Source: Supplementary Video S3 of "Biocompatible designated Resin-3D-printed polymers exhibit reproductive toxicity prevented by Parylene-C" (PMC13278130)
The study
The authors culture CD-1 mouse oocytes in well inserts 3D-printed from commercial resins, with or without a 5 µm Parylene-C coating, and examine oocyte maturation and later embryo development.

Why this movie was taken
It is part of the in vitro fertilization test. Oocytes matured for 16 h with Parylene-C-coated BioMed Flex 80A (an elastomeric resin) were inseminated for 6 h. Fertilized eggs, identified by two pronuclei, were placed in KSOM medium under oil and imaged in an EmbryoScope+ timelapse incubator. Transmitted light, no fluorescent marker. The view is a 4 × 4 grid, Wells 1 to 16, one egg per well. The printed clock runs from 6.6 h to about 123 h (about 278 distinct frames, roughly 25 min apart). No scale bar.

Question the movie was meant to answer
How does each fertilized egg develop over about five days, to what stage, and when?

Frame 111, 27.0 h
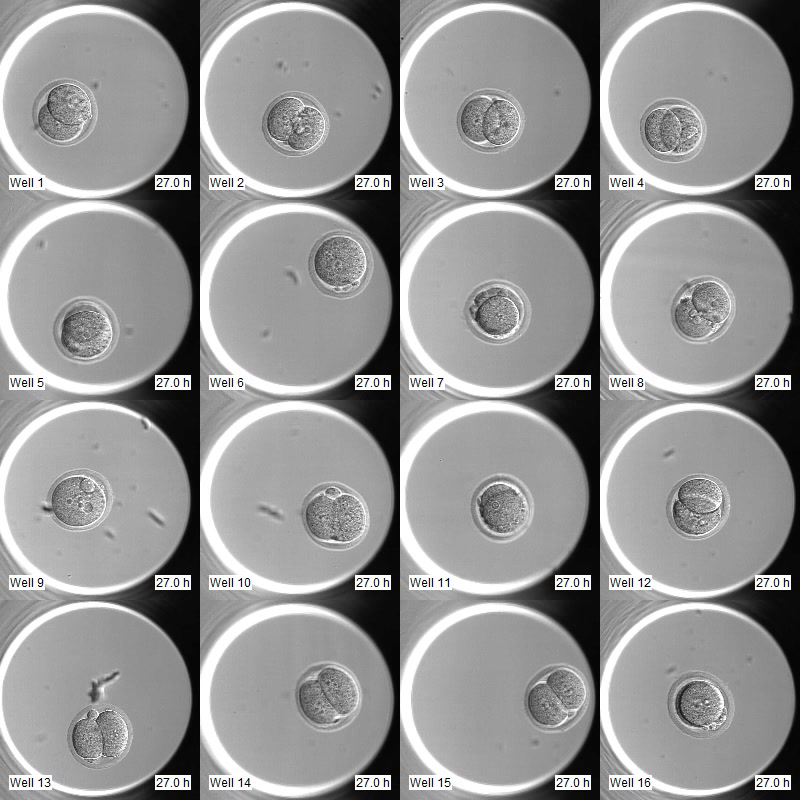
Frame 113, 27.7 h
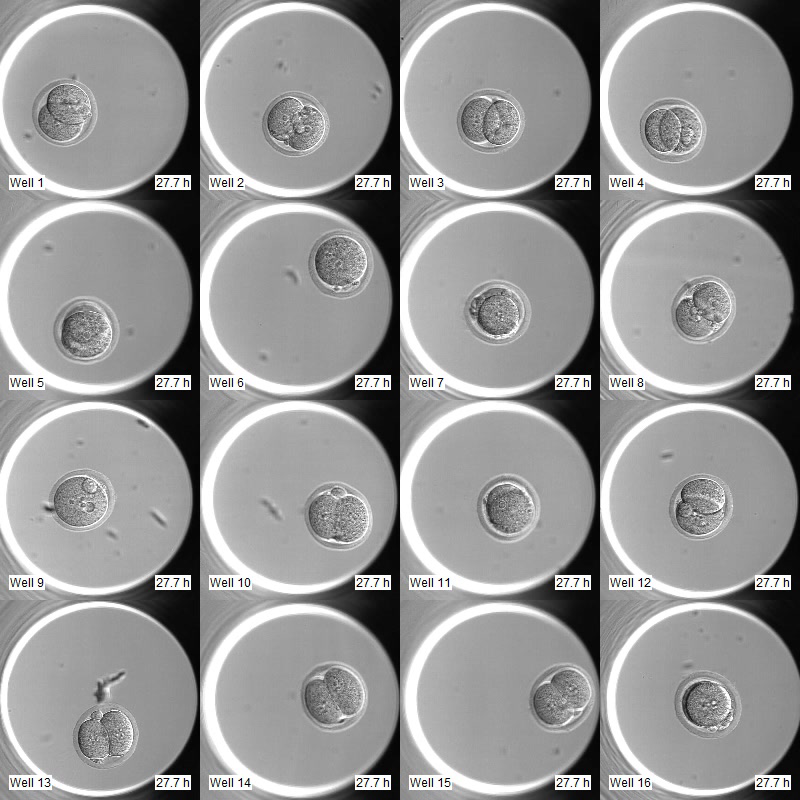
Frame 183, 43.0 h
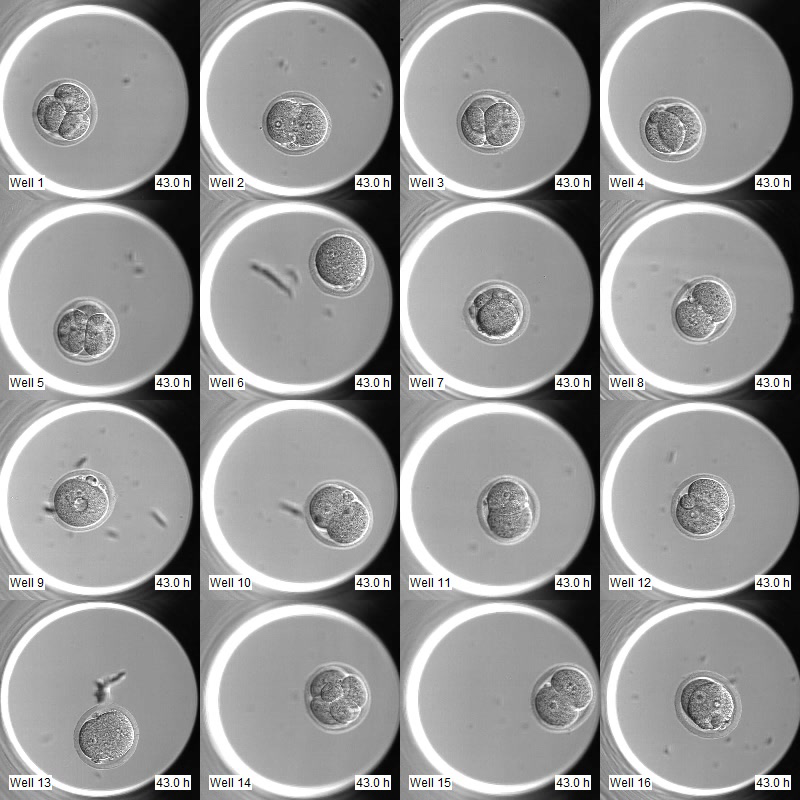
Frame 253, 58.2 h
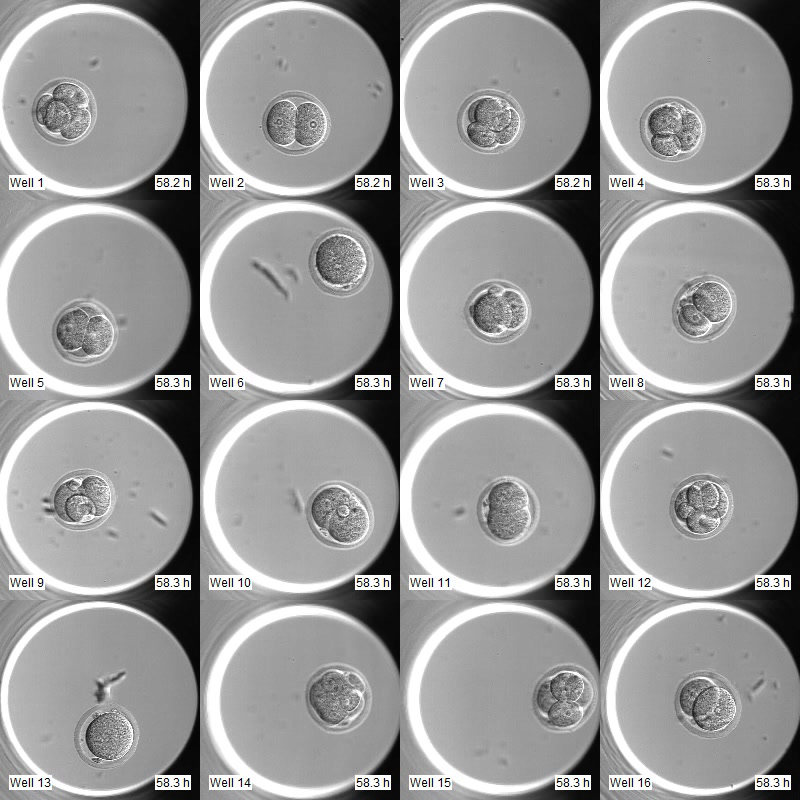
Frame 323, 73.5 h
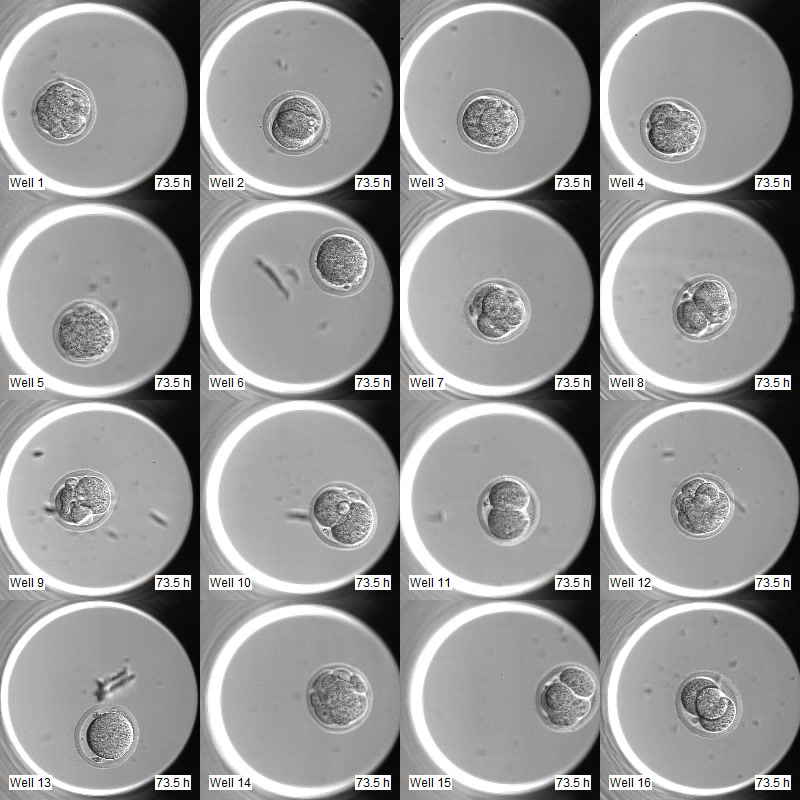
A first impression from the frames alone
Two interphase blastomeres merge back into one sphere about a day after cleaving. Seen: Well 13 is clearly two-celled from about 23 h. Its boundary fades by 38 h, is sharp again at about 48.5 h, then withdraws from one edge and is gone by about 49.5 h. One smooth sphere remains to 123 h, while the polar bodies keep their places. Directional loss of the boundary in about an hour fits a membrane opening that widens from one side under cortical tension. Inference: either the membranes fused anew, or a persistent cytoplasmic bridge from incomplete abscission reopened. The earlier fading and return of the boundary favours the bridge. The merged cell does not divide again, although experimentally fused mouse two-cell embryos often keep developing as tetraploids (established knowledge). So something besides ploidy probably blocks it.

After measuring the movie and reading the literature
Two-cell mouse embryo merges back into one cell
In 1 of 16 fertilised mouse eggs in this movie, the wall between the first two cells disappeared from one side in under an hour, a day after division, and what looks like a single cell remained that was not seen to divide again.

The tests that would settle this, focal stacks, membrane and DNA markers and dye transfer, cannot be made on this movie. What follows is one embryo in one focal plane.

In Well 13, 1 of 16 wells, the egg cleaves at 21.0 h into two cells with a sharp wall. The wall becomes hard to see from about 36 h. At 48.4-48.7 h the left cell rounds and the whole wall is sharp again. It is then lost from the polar-body edge: the lower part remains at 49.1 h, a stub at 49.3 h, nothing at 49.5 h. The left border retracts by about six pixels while the zona stays still. A line-strength measure supports the order but thinly: the lower half is clearly above background at frame 211, while the upper half is so only at 209, and the stub is within background.

Stacked cells do imitate a single cell in other wells, but here nothing rotates. Loss of one cell is harder to dismiss. The joined sphere has about 0.73 of the zygote's volume and shrinks to about half, which is what a lone sister would give. Yet there is no debris, and bright granules at the positions of both cells lie within one outline. I favour true merger.

How they merged is untested. A reopened incomplete division and new fusion both fit. Fading and return of the wall does not favour a bridge, because other embryos that stay two-cell show it. 'Interphase' is unproven: the merger comes about 28 h after cleavage, when the second division is due (24.9 ± 2.1 h), and a ring-like body in the left cell is lost from view beforehand.

In the companion movie, taken as the uncoated control by file order, 1 of 16 wells probably does the same at 53.1-53.6 h, though that embryo is fragmented and shifts during the change. None of 16 in vivo-derived embryos did on sampled frames. These counts neither link the event to in vitro maturation nor show a resin effect.

The source paper's text and supplement text do not mention it; its figures were unavailable. The nearest work opened describes human reverse cleavage, in 400 of 1,453 blastocysts; mouse two-cell fusion is known when induced by electroporation. What is left as new is a spontaneous mouse case with the wall loss seen closely. Its main use is a caution: stage counts would record this embryo simply as stopped at two cells.

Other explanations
1) One cell stacked over the other (~5%). For: stacked two-cells can look like one cell here (main Wells 5, 11, 16). Against: zona and polar bodies do not rotate; the wall shortens from one end; no second outline in later sampled frames.
2) Lysis or loss of one cell, sister surviving (~6%). For: 0.73 of zygote volume at joining and a final width of 40-41 px. Against: no debris, bright granules of both sides remain, 45 px at joining.
3) Division never completed in depth: this is a route to merger, not an alternative to it (~45% as route). For: sister cells can stay bridged (established knowledge). Against: wall runs edge to edge at 94-110 and 208-209, but in one focal plane.
4) Focus change hiding the wall (~1%): the outline itself changes.
5) Resin or coating as cause: cannot be tested. 1/16 in this movie, 1/16 probable in the presumed control, 0/16 in vivo; labels rest on file order.

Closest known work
Nearest: PMC9356443 (opened): human reverse cleavage by EmbryoScope Plus, refusion of two separate cells before 8 cells, 400 of 1,453 biopsied blastocysts; cites Liu 2014 (27.4%) and Balakier 2000 (spontaneous fusion after thawing; not opened). Same: unprovoked refusion in time-lapse. Left as new: only the species (mouse, fresh, IVM) and the close view of the wall being lost from one side.
PMC7290713 (opened): mouse two-cell fusion after electroporation, 22-23% in the electroporated controls. Same species and stage; induced.
PMC3515590 (opened): laser-induced fusion; most fused oocyte-blastomere pairs divided (6/7); Well 13 did not.
PMC4294880 (opened): mouse IVM, 84.8% asymmetric first cleavage and many two-cells at day 4; daily observation, no fusion in the passages read.
No spontaneous fresh mouse two-cell case appeared in the searches, which cover titles and abstracts only.

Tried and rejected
Three automatic segmentations of the cytoplasm failed: they traced the zona or the mask, so no area is used; edge positions replaced them. Nuclear counting after merger was inconclusive: granules and nucleoli cannot be told apart. The line-strength measure resolves a sharp wall but not a faded one, nor the final stub. The 'fading favours a bridge' argument was rejected. Resin as a specific cause is not supported, and not testable with one case per movie. S2 Well 4 was not accepted as a clean repeat because the embryo shifts during the change and shows a two-lobed outline again at frame 360 before degenerating.

